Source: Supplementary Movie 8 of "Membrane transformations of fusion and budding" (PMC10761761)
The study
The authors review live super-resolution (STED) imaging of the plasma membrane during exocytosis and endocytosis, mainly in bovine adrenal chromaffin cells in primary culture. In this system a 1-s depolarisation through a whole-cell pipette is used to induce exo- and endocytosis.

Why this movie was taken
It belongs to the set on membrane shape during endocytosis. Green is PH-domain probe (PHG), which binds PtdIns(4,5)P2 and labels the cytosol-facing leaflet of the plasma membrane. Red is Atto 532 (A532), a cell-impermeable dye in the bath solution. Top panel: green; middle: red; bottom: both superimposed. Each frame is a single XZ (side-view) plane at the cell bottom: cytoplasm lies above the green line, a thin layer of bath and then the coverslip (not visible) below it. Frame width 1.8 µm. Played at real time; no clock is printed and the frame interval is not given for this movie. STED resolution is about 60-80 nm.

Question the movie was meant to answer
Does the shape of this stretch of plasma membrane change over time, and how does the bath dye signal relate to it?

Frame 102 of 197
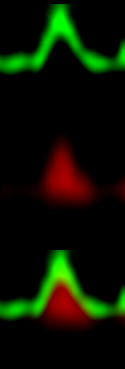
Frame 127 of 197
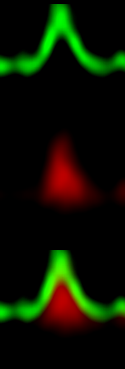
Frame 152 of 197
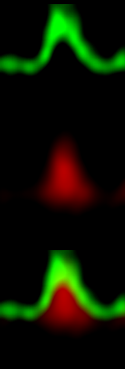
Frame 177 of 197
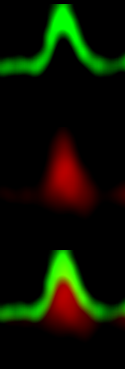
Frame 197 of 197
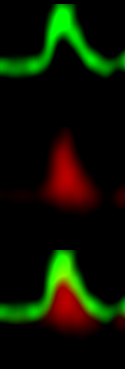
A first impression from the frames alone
Membrane keeps accumulating above the crest after the visible pit has nearly stalled. The underside gains little after about frame 127, yet PHG above it changes from a tapered, partly dim extension (frames 107, 113, 124) to a thick bright column reaching the imaging limit (frames 163, 174, 180, 185). A532 extends faintly into this region. The apparent stall may therefore apply only to the resolvable wide part, while a narrow tube or fold continues to grow out of view. If so, underside height underestimates membrane uptake and a late fission step at the hidden end would be missed. This continued growth is inference, since the top is cut off.

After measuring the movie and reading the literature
Membrane and dye climb above a stalled pit
In one membrane pit, after its underside almost stopped rising, outside dye and, less steadily, membrane signal still rose in a narrow neck above it up to the edge of the picture, so the pit may be taller than it looks, although no hollow neck could be seen.

What could not be tested comes first: the top of the structure is cut off, only one plane was imaged, no lumen can be resolved because PHG is clipped, and no dye loss or fission is seen. Everything below rests on one pit.

The stall is real. The underside climbs until about frame 105 and then gains about 17 nm in the last 70 frames. The membrane gain above it is real but less steady than the reader said. PHG 430 nm above the underside goes from about 136 to 235 grey levels, yet in blocks that trend is not significant (p=0.16), and after frame 165 it falls. Unclipped frames show no clear widening, and half the column is clipped late. A bright column had already reached the top at frames 103-105 and retreated, so the reader's 'before' frames sit in a dip. 'Keeps accumulating' to frame 197 is not supported.

The dye is the better witness, being never saturated. Its tip rises about 100 nm after frame 127 at constant peak brightness. Compared at the same underside height, it is still 5-7 pixels higher late than early, and a fit over frames 101-197 gives 9.9 pixels (95% CI 7.4-13.9). Only its upper tail lengthens. Two limits remain: axial resolution is 150-200 nm, and dye in the topmost rows is no brighter than red found on bright flat membrane.

Movie 11 shows what such a column can become. A Λ grows a column above its crest, its underside sinks, dye enters, a lumen opens and the dye disappears. So underside height can misreport uptake: seen in that 1 event. Movies 9 and 13 go from Λ to Ω without a column, so the route is not general. Movie 11 is also not identical: its underside falls and its column begins without dye.

The authors already describe spike- or tube-like protrusions of 100-500 nm at growing Λ tips in 38 of 79 events, explained by actin pulling, and cite this movie. Fig. 5b I appears to end before the thick column; Fig. 6 draws no tip tube. The 2021 report could not be read.

My reading is an unresolved, dye-accessible tip or neck (55%); the main rivals are a ridge entering the plane (20%) and blur, clipping or bleed-through (18%). Growth out of view and hidden fission stay conjecture. The finding is a modest extension of known behaviour and a caution about measuring pits by their visible crest.

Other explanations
1) Ridge or spike moving into the single Y plane with no new membrane: 20%. For: fr 103-105 flare and retreat; frame-to-frame variability; PHG decline after fr 165; the 2022 paper names deviation from the Y plane as a reason spikes vanish. Against: dye rise is monotonic in trend. Not excluded; needs adjacent planes.
2) Axial blur, display clipping or PHG bleed-through into the red channel: 18%. For: Z resolution 150-200 nm; dye at y=6 is no higher than red on bright flat membrane; half the column is clipped late. Against: bleed-through is absent in Movie 11 (red mean 0.06 where PHG >200, 189 px; 0.12 where >120, 2,798 px), though red near bright PHG in Movie 10 averages 11, 95th percentile 40, beside an emptied lumen; dye at y=15 is 57; only the upper dye tail lengthens.
3) Unrelated PHG-positive membrane above the crest: 5%. Against: grows from the crest with a centred dye tail. Cannot be excluded with the top cut off.
4) Other, including a hidden fission at the far end: 2%. No positive evidence: dye does not dim.

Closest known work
PMC9237132 (opened), nearest: same group and preparation; thin tube- or spike-like protrusions of ~100-500 nm transiently appear at the growing Λ tip in 38 of 79 events, with F-actin on the tip and some filaments beyond the frame; modelling includes tether/tube shapes; Λ height measured from the PHG base membrane. Same: membrane tube at a Λ tip. Left as new: one pit in which the tip structure is thicker, persists and carries dye higher while the wide part has stalled.
PMC10761761 (source, opened): Movie 11 / Fig. 5b IV is the closest visual match.
PMC9444071 (opened, a check, keyword passages): review repeating the spike with actin; no stalled-pit column in those passages.
PMC11166961 (opened, a check, keyword passages): pore closure judged by dye dimming; no tip tube in those passages.
Shin et al. 2021 Neuron, the stated origin of Movies 8-11, was not found in PMC searches and could not be read, so it may already describe this. PMC3753550 and PMC4627814: abstracts only.

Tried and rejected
Rejected as causes: repeated frames; global brightening or bleaching (panel PHG and red peak flat); base drift (+0.5 px); crest rise alone (dye tip higher at matched underside). Not fully rejected: bleed-through near the frame top.
Negative or uninformative: frame-to-frame coupling of column PHG and dye is weak (detrended -0.27, p=0.008; -0.05, p=0.66), so a shared slow trend is not proof of one structure. PHG lumen test in Movie 8 impossible through clipping; the same width measure does find the lumen in Movie 11 (289-404 nm from fr 87). One detrended test returned NaN and is not used. Single-frame p-values are optimistic because frames are autocorrelated; block tests are given beside them.

